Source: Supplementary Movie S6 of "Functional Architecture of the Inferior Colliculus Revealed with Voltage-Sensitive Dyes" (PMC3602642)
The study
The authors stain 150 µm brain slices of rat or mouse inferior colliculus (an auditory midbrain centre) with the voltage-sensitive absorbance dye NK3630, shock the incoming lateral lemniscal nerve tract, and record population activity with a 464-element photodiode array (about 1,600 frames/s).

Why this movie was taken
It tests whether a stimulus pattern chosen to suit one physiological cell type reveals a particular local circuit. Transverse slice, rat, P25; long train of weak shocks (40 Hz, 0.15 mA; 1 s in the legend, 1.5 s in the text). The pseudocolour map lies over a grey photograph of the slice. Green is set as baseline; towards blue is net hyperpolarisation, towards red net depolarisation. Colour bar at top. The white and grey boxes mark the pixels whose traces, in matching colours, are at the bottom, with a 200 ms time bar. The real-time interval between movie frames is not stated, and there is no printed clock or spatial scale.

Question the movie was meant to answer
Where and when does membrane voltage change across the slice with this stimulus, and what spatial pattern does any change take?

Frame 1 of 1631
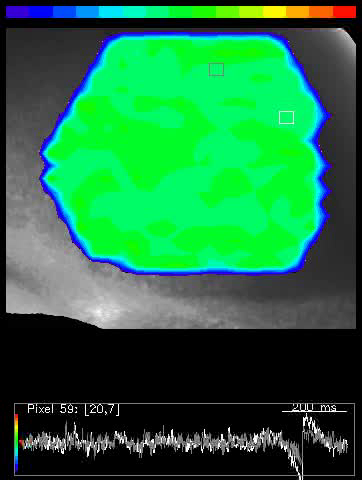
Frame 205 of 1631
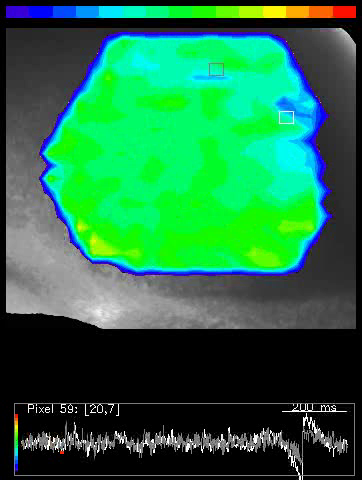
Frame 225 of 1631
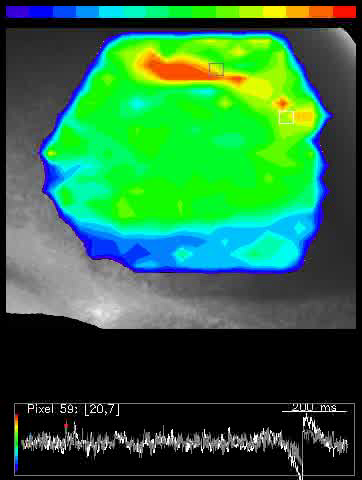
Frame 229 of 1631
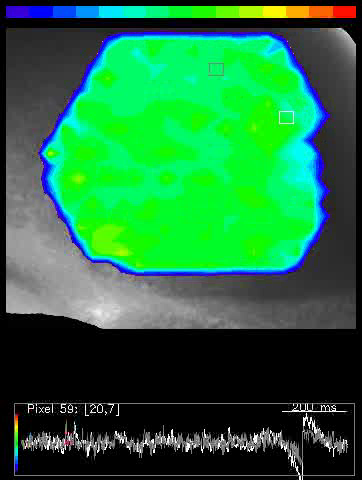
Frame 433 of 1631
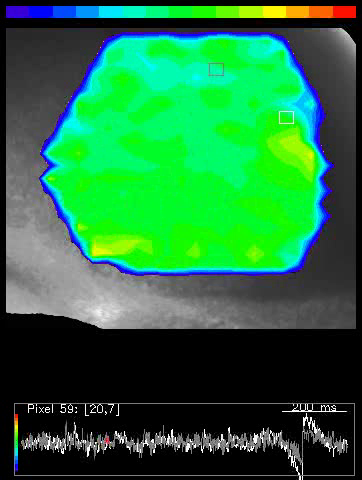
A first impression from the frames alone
A small margin site follows the 40 Hz train through the whole record, and neither boxed trace samples it well. Seen: a fast-rise, slow-fall net depolarisation recurs about every 25 ms (frames 140, 280, 433, 512, 559, 637, 841, 1045, 1163, 1249 catch it; 205 and 1070 catch the negative trough), while most central tissue stays within a step or two of baseline. The boxed traces carry this rhythm only weakly and are dominated by the single late swing. Known: lemniscal glutamatergic input would give EPSPs with this time course. Inference: the most stimulus-linked signal is a restricted zone of lemniscal terminals and targets, and a reader of the two traces would miss it. Shock-evoked micromovement at the array edge is not excluded.

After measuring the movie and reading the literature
One small spot answers every nerve shock
In one slice of the auditory midbrain, a patch of roughly ten detectors at the edge of the recording window jumped in all 32 of the 40-per-second cycles measured before the big late swing, while the two plotted traces barely showed the rhythm; what makes it jump was not tested in this slice.

First, what could not be tested: this slice has no 640 nm, TTX or glutamate-block record, no shock channel and no unstimulated stretch. The cause is therefore inferred.

The movie was made to show a late hyperpolarisation and rebound during a weak 40 Hz lemniscal train. The first reader noticed a small patch below the white box that seems to answer every shock. In this one recording the patch is real. It repeats every 25.01 ms, with harmonics to 200 Hz, and steps up in 32 of 32 cycles before the swing and 4 of 4 well after it. Wrong periods give at most 2.65 colour levels against 6.2. The boxed pixels carry about 40% of its size; their steps are positive in only 22 and 18 of 32 cycles.

The patch lies at the edge of the diode window, not demonstrably the slice margin. Nor is it unique: a lower-left edge site steps in 31 of 32 cycles, and a top band follows in a different phase.

The likeliest cause is local evoked depolarisation near lemniscal entry. The same sawtooth is plotted in other slices during 20 Hz trains, beside the shock channel (Fig. 13A), and it is larger under GABA-A block (Fig. 9B), as a neural signal would be. Movement is the main rival. The followers sit on edges, some in opposite phase, and outside the focus the step map is inversely related to the slice-wide event near frame 225 (r = -0.48). On the other side, it does not match the reversal map there (r = 0.08). Glutamatergic terminals and targets are not shown.

The paper has part of this. Figure 14B frame 2112, a 'small, localized' depolarisation before the rebound, aligns with cycle 31. That it recurs in this slice, in a train type said to evoke little or no depolarisation, is not stated. Train-locked sites occur in 3 of 3 other train movies, at 20 Hz in S2 and S3 and, by its own time bar, 80 Hz in S5.

I tested whether the rebound starts at this patch. It is strongest there (72-73 of 76 blocks hot), but the boxed and top regions rise within the same sample. I withdraw 'seeded'; only co-location with the strongest rebound remains, in one event.

What is left is a modest correction to how this movie is read: an ordinary kind of train-following response, shown once in the figure, recurs throughout the record.

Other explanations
1. Shock-evoked micromovement or light-path change at the edge: about 20%. For: points listed under 'Against' above; S1 shows a coloured lower rim in frame 1 that is still there at frame 100; PMC4455916 excluded diodes within 100 µm of the electrode for movement. Against: abrupt rise, compact patch, electrode placed well away by Methods. The step map does not match the late-swing reversal outside the focus (r = 0.08), so it is not simply the same slice-wide pattern. Brightness gradients beyond the window did not discriminate.
2. Electrical pickup: about 3%. Should be brief and widespread; this is local and lasts most of 25 ms.
3. Mains or video coding: under 2%. The 60 Hz map differs; 40.74 frames is not a whole block.
4. Noise: excluded by wrong-period controls.
5. Glial transporter current: may contribute; present within 5 ms in hippocampus with this dye, not detected by the source authors in 6 slices.

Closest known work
Nearest: PMC3602642 (opened, the source). Same: this spot in one frame (14B), 1:1 local following in a mouse slice (14A), and the same sawtooth in 20 Hz trains (9B, 13A). Left as new: only that the spot recurs in 32 of 32 cycles of this weak-train slice and after the swing, and that the boxed traces miss it. In 14A following is said to be lost later in the train.
PMC6646678 (opened, passages): chicken inferior colliculus slices, lemniscal shocks evoke mostly AMPA EPSPs; paired-pulse depression in 11 of 22 neurons. Single cells, no map, not this train.
PMC4455916 (opened, passages): NK3630 with a 464-diode array in hippocampus; glial component and movement exclusion. Method only.
PMC6085899 (search listing only): anatomical input domains in bat.

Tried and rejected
Rebound seeded at the focus: withdrawn, other regions rise in the same 1.84 ms sample. Exponential decay: fit failed, the fall is nearly linear. Depression: folded range falls 5.6, 4.7, 4.0 but the cycle trend is not significant (rho -0.24, p 0.19). Brightness gradients: not discriminating, some samples contaminated by overlay colour. Clipping at the focus before frame 1300: 0.4% at the top, so not the cause.

